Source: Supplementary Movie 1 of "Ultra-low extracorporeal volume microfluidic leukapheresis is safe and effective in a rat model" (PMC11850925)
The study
The authors build microfluidic devices based on controlled incremental filtration (CIF), meant to sort blood cells by size, and test them with undiluted human whole blood in vitro and in a blood circuit connected to living rats.

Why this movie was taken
It is part of the in vitro tests with leukemic cells. Cells of the human acute myeloid leukemia line MV-4-11, stained with the fluorescent dye DiI, were spiked into undiluted human whole blood at about 10^5 per mL (printed as "105"). Bright field and fluorescence are viewed together; bright spots are the stained cells. One CIF element is viewed: a middle (retentate) channel lies between two side (filtrate) channels, separated from them by rows of slanted, pill-shaped posts with gaps of about 20 µm. Blood is pumped at 1.2 mL/min through eight such elements in parallel. Which device design is shown, the frame interval and the scale are not stated; no clock or scale bar is visible in the frames supplied.

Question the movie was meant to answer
How are the stained leukemia cells distributed between the middle and side channels as the blood flows through?

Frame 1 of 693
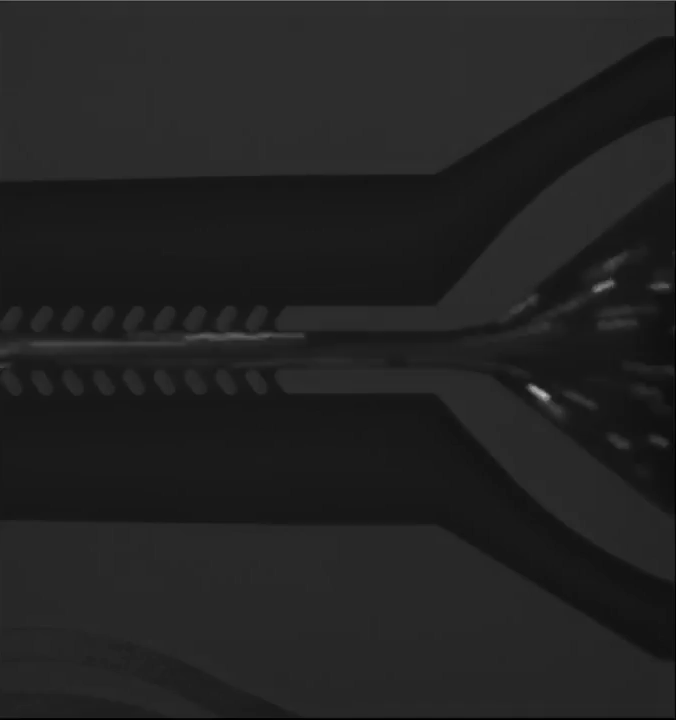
Undiluted human blood is being divided between a middle retentate channel and two side filtrate channels, and the question is which way the spiked MV-4-11 leukemia cells go. Red cells crowd the blood and, with plasma, can pass through the post gaps. Leukemic blasts are typically about 10–15 µm across, so the roughly 20 µm gaps should not simply sieve them. In controlled incremental filtration, each gap draws off a thin layer of fluid next to the posts; a cell whose centre lies beyond that layer stays in the middle, while smaller cells nearer the wall can leave. Dense blood makes this a demanding test, because red-cell collisions can push larger, stiffer white cells toward the walls.

Flow already appears established, and this is probably the element's downstream end, since the posts stop and the side channels widen slightly toward separate exits. DiI-stained cells draw streaks several posts long in the narrow middle channel, one running close to a post row, then shorter streaks where the channel broadens and the cells slow. No distinct stained cell is visible in either side channel, consistent with retention, but a single frame could miss fast cells or ones hidden by light-absorbing red cells.

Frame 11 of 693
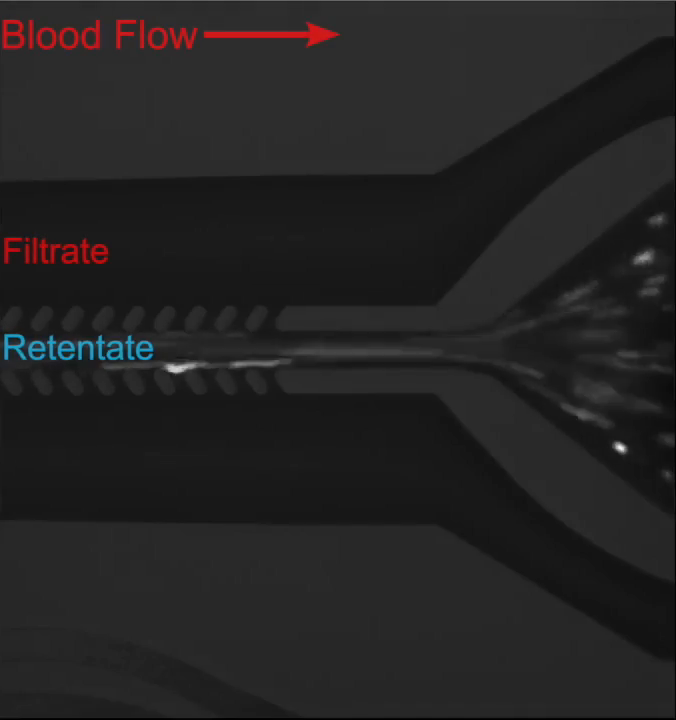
The MV-4-11 cells hugging the posts are being retained even though they sample the gaps. A bright stained cell next to one post row dips toward a gap mouth, yet about two posts further along what is probably the same cell is still in the retentate. Some of the post-side tracks are slightly wavy. This fits controlled incremental filtration: fluid leaving through each gap pulls the cell outward, but its centre probably stays beyond the thin layer being withdrawn, so it rejoins the onward flow past the next post.

That cell travels several-fold slower than its neighbours nearer mid-channel, as expected for the slow fluid beside a wall. Being slow and close to the posts, it is among the cells most exposed to loss. Past the posts, another bright cell creeps along the wall of the widening retentate. No bright stained cell appears in the filtrate, but very faint, broken traces flicker through both filtrate channels partway into this interval, so a few stained particles may already be leaking. The flow arrow supports this being the downstream end.

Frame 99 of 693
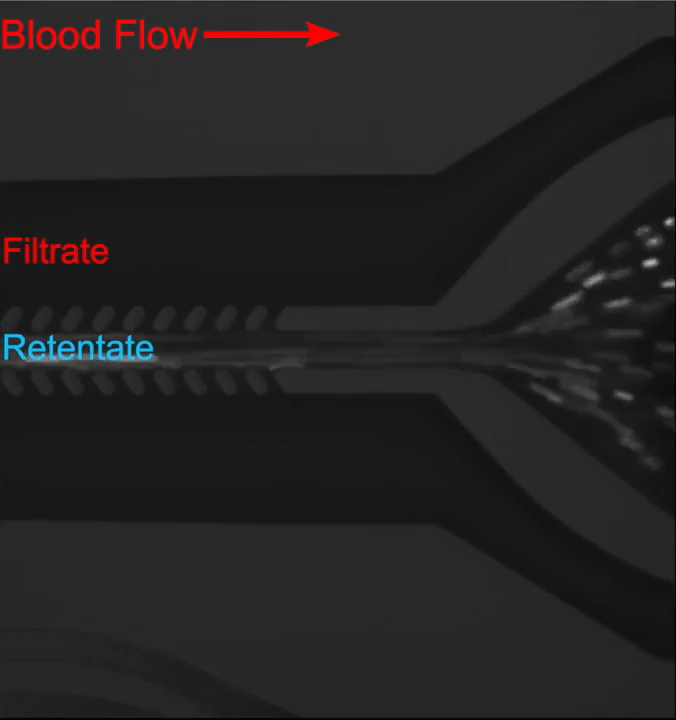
The retentate delivers most MV-4-11 cells, but stained particles are already leaking into both filtrate channels. Around frames 59–63 a long, thin streak about eleven posts long runs a quarter of the way out in one filtrate channel, while another particle skims the outer face of the posts in the other, advancing about five posts between successive views. A brighter streak follows near frame 93, its next segment starting where the first ended and bending into that channel's exit, so it is a real particle carried by the filtrate. Filtrate flow is fast enough to smear escapees into faint lines; none is seen crossing a gap. Small or deformable cells, or cells knocked outward by red cells, could fall within the withdrawn layer; dye-bearing fragments are also possible.

Different leukemic cells repeatedly travel beside the posts, and one dips into a gap mouth, rejoins the flow and now slides along the wall just past the last gap, having stayed in the retentate. None stays lodged against a post, so there is no sign of adhesion or clogging. In the outlet the cells fan toward both walls, often leaving the midline sparser. Red-cell collisions may have pushed these cells outward, but faster, fainter midline cells could give the same impression.

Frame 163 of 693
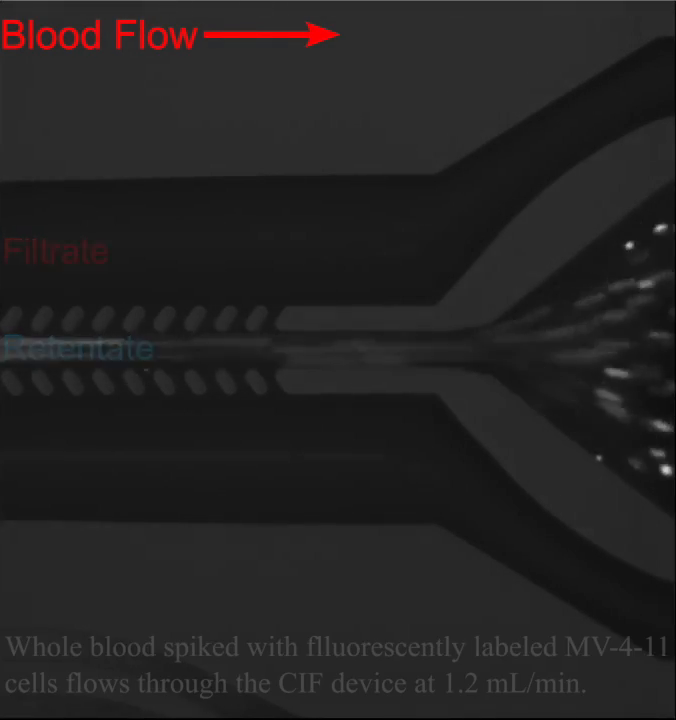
A few MV-4-11 cells, or dye-bearing fragments of them, keep escaping into the filtrate, although most stained cells still leave in the retentate. At least five thin streaks, each many posts long, appear in this interval. Those near frames 127, 131 and 163 lie midway across one filtrate channel, so these particles probably crossed gaps further upstream. At frame 143 one particle runs in each filtrate channel at once, the two nearer the posts, and both streaks bend into the exits. No crossing is visible. In the middle of the filtrate a particle covers much of the visible post section between successive views, so it is smeared thin and easily missed.

A compact stained spot, smaller than most of the cells, creeps along the retentate outlet wall throughout most of this interval, slowing after the neck while neighbours rush past. Near-wall drag or weak, transient contact could explain this; its continued movement argues against firm adhesion.

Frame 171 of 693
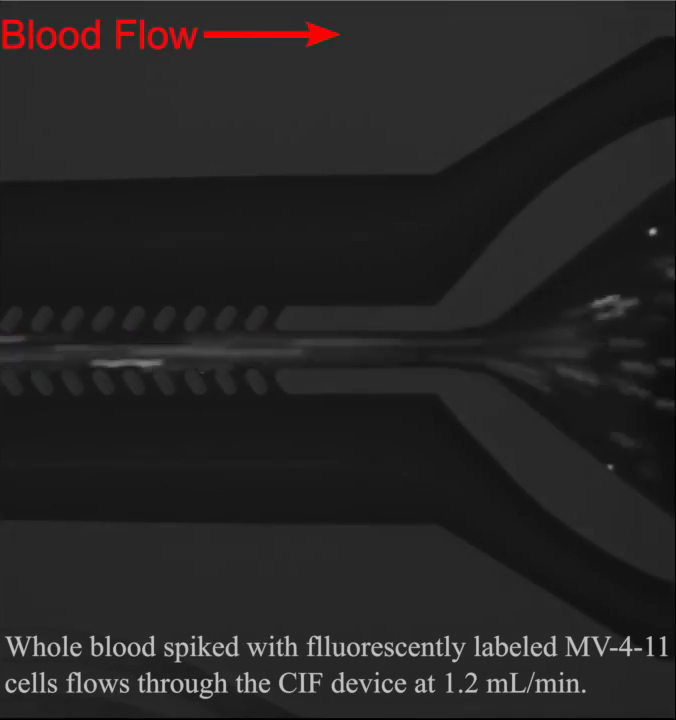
The retentate is still carrying away most of the MV-4-11 cells, including those most at risk of escape. A bright cell enters close to one post row and passes several gaps without being drawn out. Its gently wavy track suggests that each gap tugs it outward before the onward flow recaptures it. It travels several-fold slower than cells nearer mid-channel, whose streaks span many posts.

Two compact stained particles creep along opposite walls of the widening outlet, advancing steadily while others overtake them; one is the small slow spot already noted. Seeing this on both walls favours slow near-wall flow over firm adhesion, though weak rolling contact remains possible.

A branched, crooked signal also moves down the outlet as one unit. It may be a small group of cells tumbling together; a clump would be even less likely to leave through a gap, but overlapping tracks could look similar.

One filtrate channel shows another very faint streak, about ten posts long and just beyond its midline, so low-level escape probably continues.

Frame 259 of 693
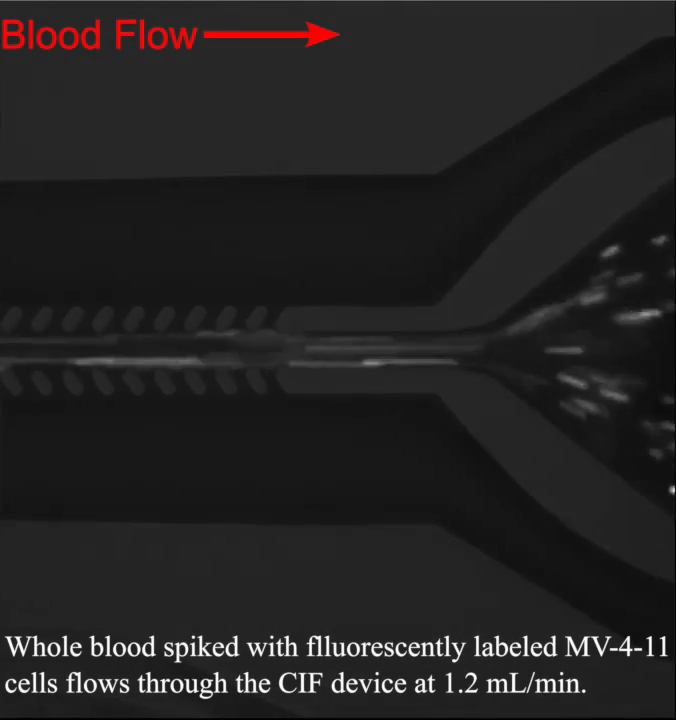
The retentate keeps collecting most MV-4-11 cells, but this interval brings the brightest escapee so far. Near frame 251 a sharp streak more than nine posts long runs just outside one post row in the filtrate, and its continuation follows that channel into its exit. Its light, summed along the streak, is at least that of a typical cell in the retentate, so it is probably a whole stained cell rather than a fragment. A fainter particle had taken almost the same path near frames 239–241, and weaker streaks crossed the other filtrate channel. Lying so near the posts, the brighter two probably crossed recently, though unseen.

Many cells leave the sorting section in two lanes beside the opposing post rows, then open into two fans in the outlet. Red-cell crowding toward mid-channel could produce this margination; in other microchannels, leukocytes marginate preferentially just past an expansion [PMC2740820]. But a few cells still exit along the midline, and faster ones there would look dimmer.

The small slow spot finishes its creep along the outlet wall at a nearly constant pace, taking about four times as long as a later, brighter cell on the same wall, which slows as the channel widens. Neither visibly stops, which favours different depths in slow near-wall flow over stop-and-go adhesion.

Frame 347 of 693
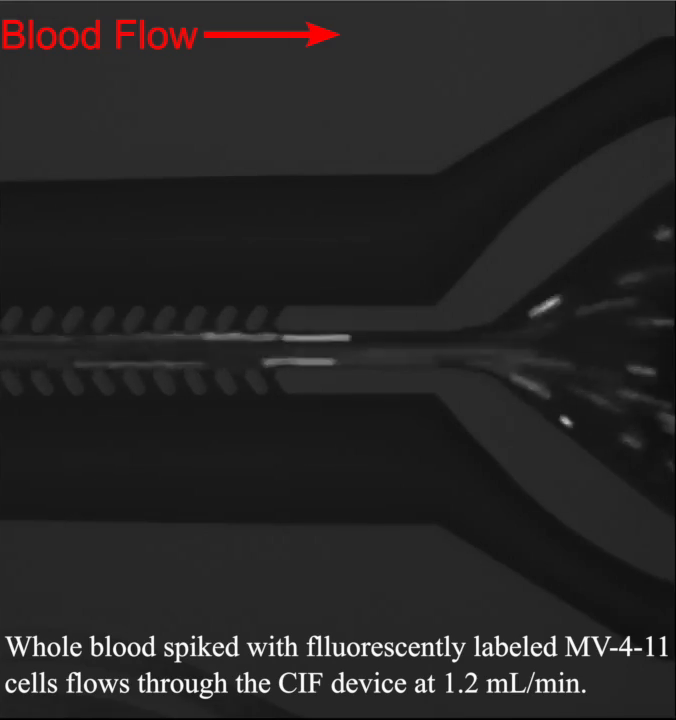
The retentate still carries nearly all the visible MV-4-11 cells, with further low-level leakage on both sides. Near frame 333 a faint, thin streak about eight posts long runs just outside one post row. Near frames 343–345 another particle skims the opposite row in the other filtrate channel, its second segment starting where the first ended, about six posts on. Because both lie so close to the posts, these cells or dye-bearing fragments may have slipped through gaps recently, though no crossing was seen. A tiny stained speck also creeps along the filtrate side of that opposite row, reaches the last gap and hovers there for several views without clearly leaving; its small size suggests debris or a fragment rather than an intact blast.

Bright cells now pass the final gaps beside both post rows and stay in the retentate. The two-lane pattern is less strict than I suggested: partway through, stained cells filled the outlet fan, including its midline. Chance arrival of cells, or shifting red-cell collisions, could cause that variation. Compact cells still move slowly near the outlet walls, with no visible build-up or clogging.

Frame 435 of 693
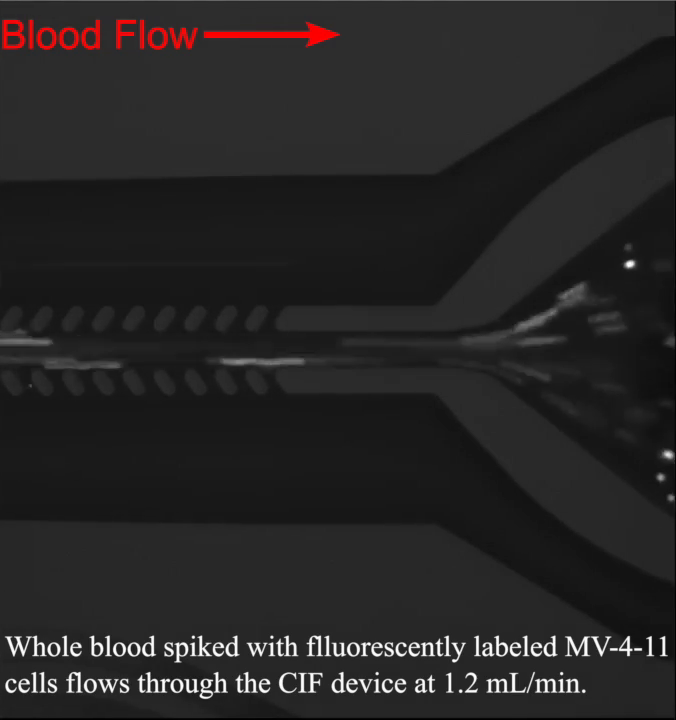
The retentate still carries away nearly all the visible MV-4-11 cells, while low-level leakage continues. A very faint streak about nine posts long now lies in one filtrate channel, roughly a third of the way out from the post row. Earlier in the interval a similar streak crossed the middle of the other filtrate channel, near frame 373, and a broken, fainter one appeared near frame 385. Escaped cells or dye-bearing fragments moving fast would leave such traces, though no crossing was seen. A tiny, almost stationary speck in a gap of the opposite row is much smaller than the cells, so it is more likely debris or a fragment than an escaping blast.

Bright cells beside both rows, some on wavy tracks, remain in the retentate. The margination I inferred earlier now looks weaker: partway through, many dim, strongly smeared cells ran mid-channel, and stained cells then spanned the outlet, midline included. Speed smearing therefore probably exaggerates the bright wall lanes.

Along one outlet wall, what is probably a single cell creeps at a nearly constant pace, again favouring slow near-wall flow over firm adhesion.

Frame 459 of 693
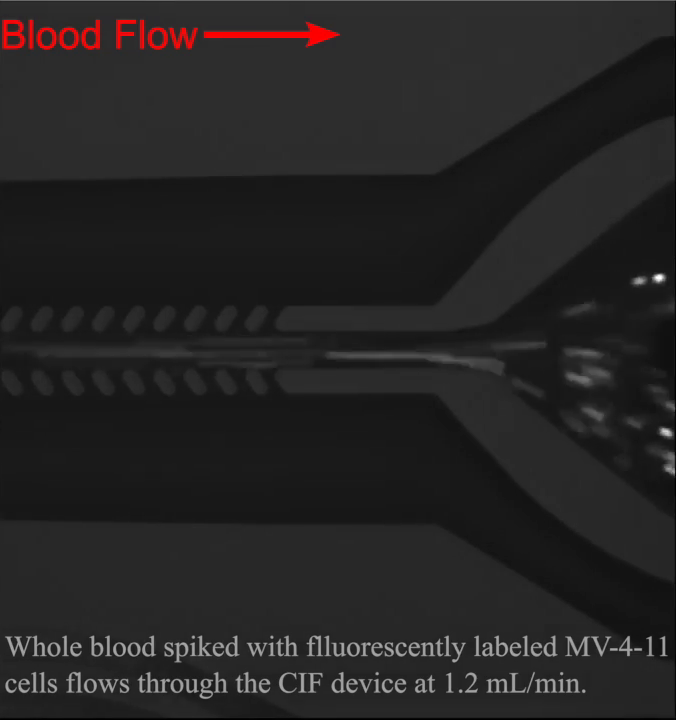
The retentate is delivering a denser group of MV-4-11 cells to its outlet, but leakage continues on both sides. Near frame 441 two faint, parallel streaks run in one filtrate channel, and within a few frames two more cross the other, one bending into its exit; by the end of the interval both channels look dark again. The cells most exposed to loss still stay in: very bright, wavy tracks run close against one post row, dipping at successive gaps, and stained cells then continue past the last posts within the retentate. The repeated dips fit cells being tugged by each withdrawal but released, probably because their centres stay beyond the layer removed.

Past the neck, the cells slow with the spreading blood. Two bright cells, probably tracked correctly, drift along one side of the outlet, and the gap between them shrinks as the leader slows first. That smooth slowing needs no adhesion.

Stained cells briefly favour two lanes, then fill the outlet, including its midline, within a few frames. Such rapid switching further weakens steady margination and favours chance arrival or shifting red-cell collisions.

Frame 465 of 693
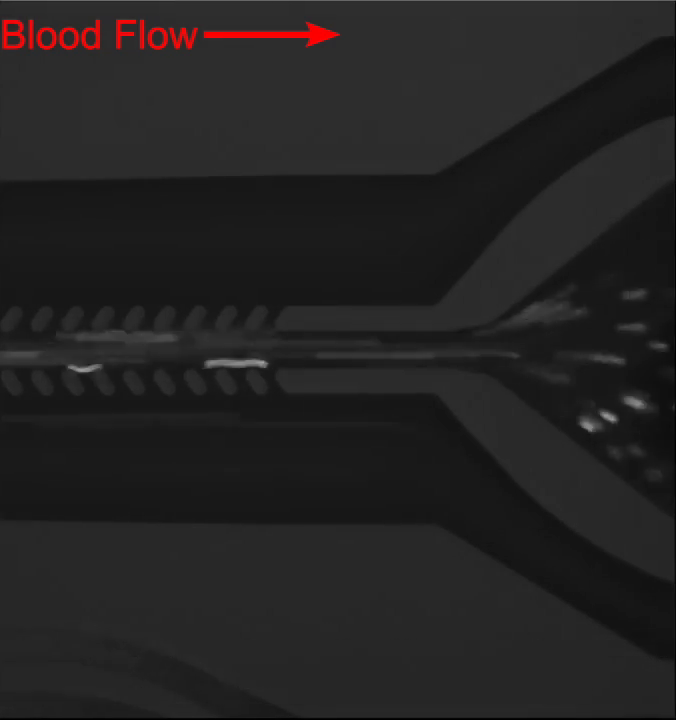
The post-side MV-4-11 cells are retained here even at the edge of the withdrawn layer, though low-level leakage into the filtrate has recurred. Two bright cells follow the same post row. The trailing one bends into a gap mouth, then repeats almost the same dip two posts downstream, still inside the retentate. It moves about half as fast as the straighter-running leader, so it probably lies deeper in the slow wall layer and feels each withdrawal more strongly.

In the filtrate beside that row, a faint, straight streak appears, more than ten posts long and about a fifth of the way out. It is probably one or two fast escaped cells or dye-bearing fragments. No crossing is seen, and neither bright cell is its source.

Past the neck, three neighbouring cells travel together and then separate, the one farthest from the wall pulling ahead. Shear in the spreading flow explains this, and argues against a cohesive clump.

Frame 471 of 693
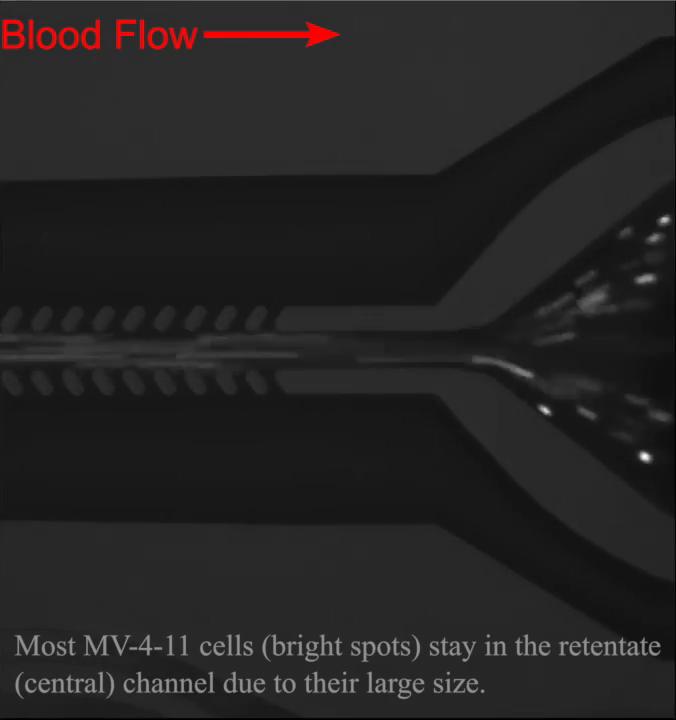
The retentate goes on collecting nearly all the visible MV-4-11 cells. One bright cell runs straight beside a post row, clears the last gap and enters the neck still in the retentate. By the end of the interval, most stained cells between the posts are dim, long streaks nearer mid-channel, farther from the fluid each gap withdraws. A second faint, long streak appears near frame 467 in the same filtrate channel, now almost halfway across it, so this is probably another escapee that crossed further upstream. It too is gone by the end, so leakage looks intermittent.

Past the neck, the blood spreads and shear separates the cells. Bright cells beside the two outlet walls creep forward while one farther in covers about twice the distance, again without sign of arrest. The cells fan into two groups with a sparser midline, though fast, dim cells there could be undercounted.

The authors' caption now says most cells stay because of their large size. The movie supports "most" and allows for a few escapees, but size as the cause rests on the filtration principle, since no smaller stained cells are shown for comparison.

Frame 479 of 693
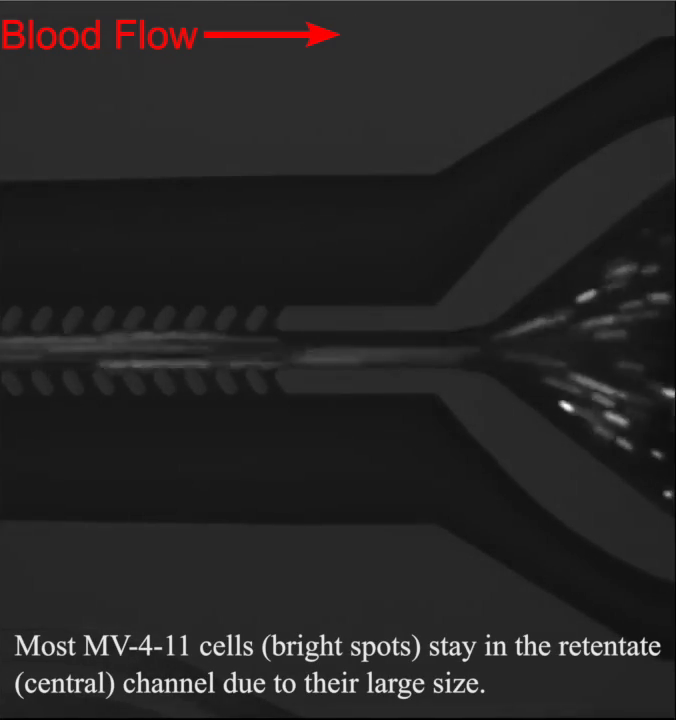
The retentate is carrying a dense, fast group of mostly dim MV-4-11 cells to its outlet, with no clear new escapee in the filtrate. A patch of smeared signal sweeps from the last gaps into the neck, while a compact cell beside the outlet wall only creeps forward. The group is probably running in the fast core, beyond the fluid each gap withdraws; the slow cell lies in wall drag, with no sign of arrest. A brighter streak beside one post row also remains within the retentate.

Cells then occupy much of the outlet, including the midline, and spread apart as the blood slows. A broad, blurred patch drifts there as one unit, perhaps a small clump or overlapping, out-of-focus cells.

Nearly the whole outlet population changes between two neighbouring frames, too abruptly for its slowest cells, so the footage probably skips time. The rapid lane switching I used earlier against margination may therefore partly reflect such skips.

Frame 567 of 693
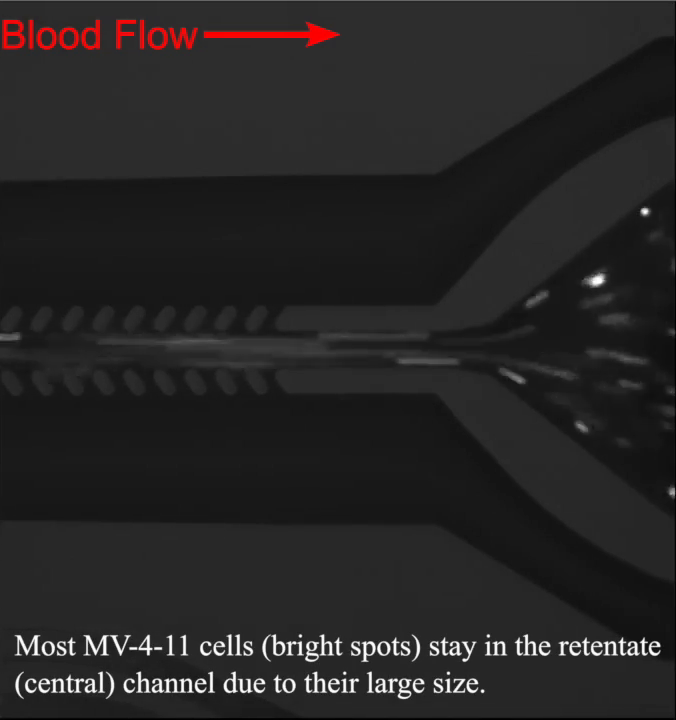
The retentate keeps collecting nearly all the visible MV-4-11 cells, while faint streaks still pass through the filtrate. The clearest, near frame 525, runs the length of the post section about a third of the way across one filtrate channel and turns toward its exit; weaker ones near frames 507 and 533 take similar paths. They are probably escaped cells or dye-bearing fragments that crossed further upstream. Bright, sometimes wavy tracks still run beside both post rows, and stained cells continue through the neck within the retentate. A faint blur reaches toward a few gaps of one row, but no cell is seen to pass through.

The cells now show the flow profile clearly. In the neck, a cell near one wall leaves a streak about half as long as one near the opposite wall, while dim mid-channel streaks look longer. In the outlet, cells shorten to compact spots beside the walls. Slow cells stay in view longer and look brighter, so wall positions are probably over-represented, which again weakens the margination reading.

Compact cells keep reappearing beside the same outlet wall, but their changing positions and grouping suggest turnover, with no visible build-up. One large bright spot there may be a doublet or two overlapping cells.

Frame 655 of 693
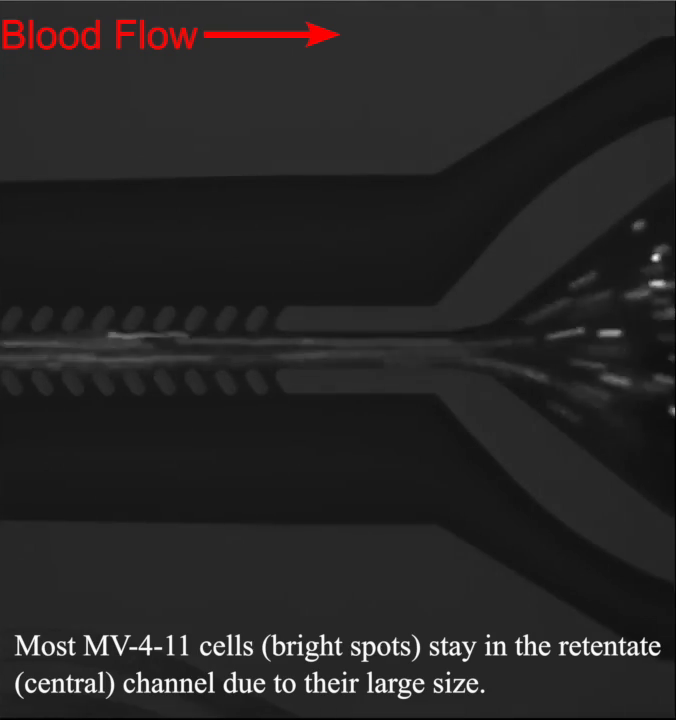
The retentate is still collecting nearly all the visible MV-4-11 cells, and the sorting looks broadly steady, but one filtrate channel carries a run of escapees. About eight streaks pass through it in this interval. Near frame 577 one lies just outside the last posts and bends into the exit; near frames 607, 611 and 625 others run about two fifths of the way across, and near frame 613 one runs close to the outer wall. Some continue end to end between successive views, as a moving particle should. Such different positions suggest cells or fragments that crossed at many gaps along the element, the outermost probably earliest. In the current frame a bright cell follows one post row, its gently wavy track spanning two to three gaps without leaving, while dimmer, longer streaks fill the faster core.

In the outlet, compact pairs of cells appear beside one wall. One pair is nearly touching, and a pair farther downstream, possibly the same one, is slightly separated. Neighbours carried together by slow flow would explain this as well as a weak doublet would, and no wall build-up follows.

Stained cells favour the two sides at one moment, then spread nearer the midline. A short, bright streak now lies close to the midline, so that cell is probably slow because it is near the channel floor or ceiling. Brightness therefore reflects depth as well as distance from the side walls, further limiting what the bright lanes can say about margination.

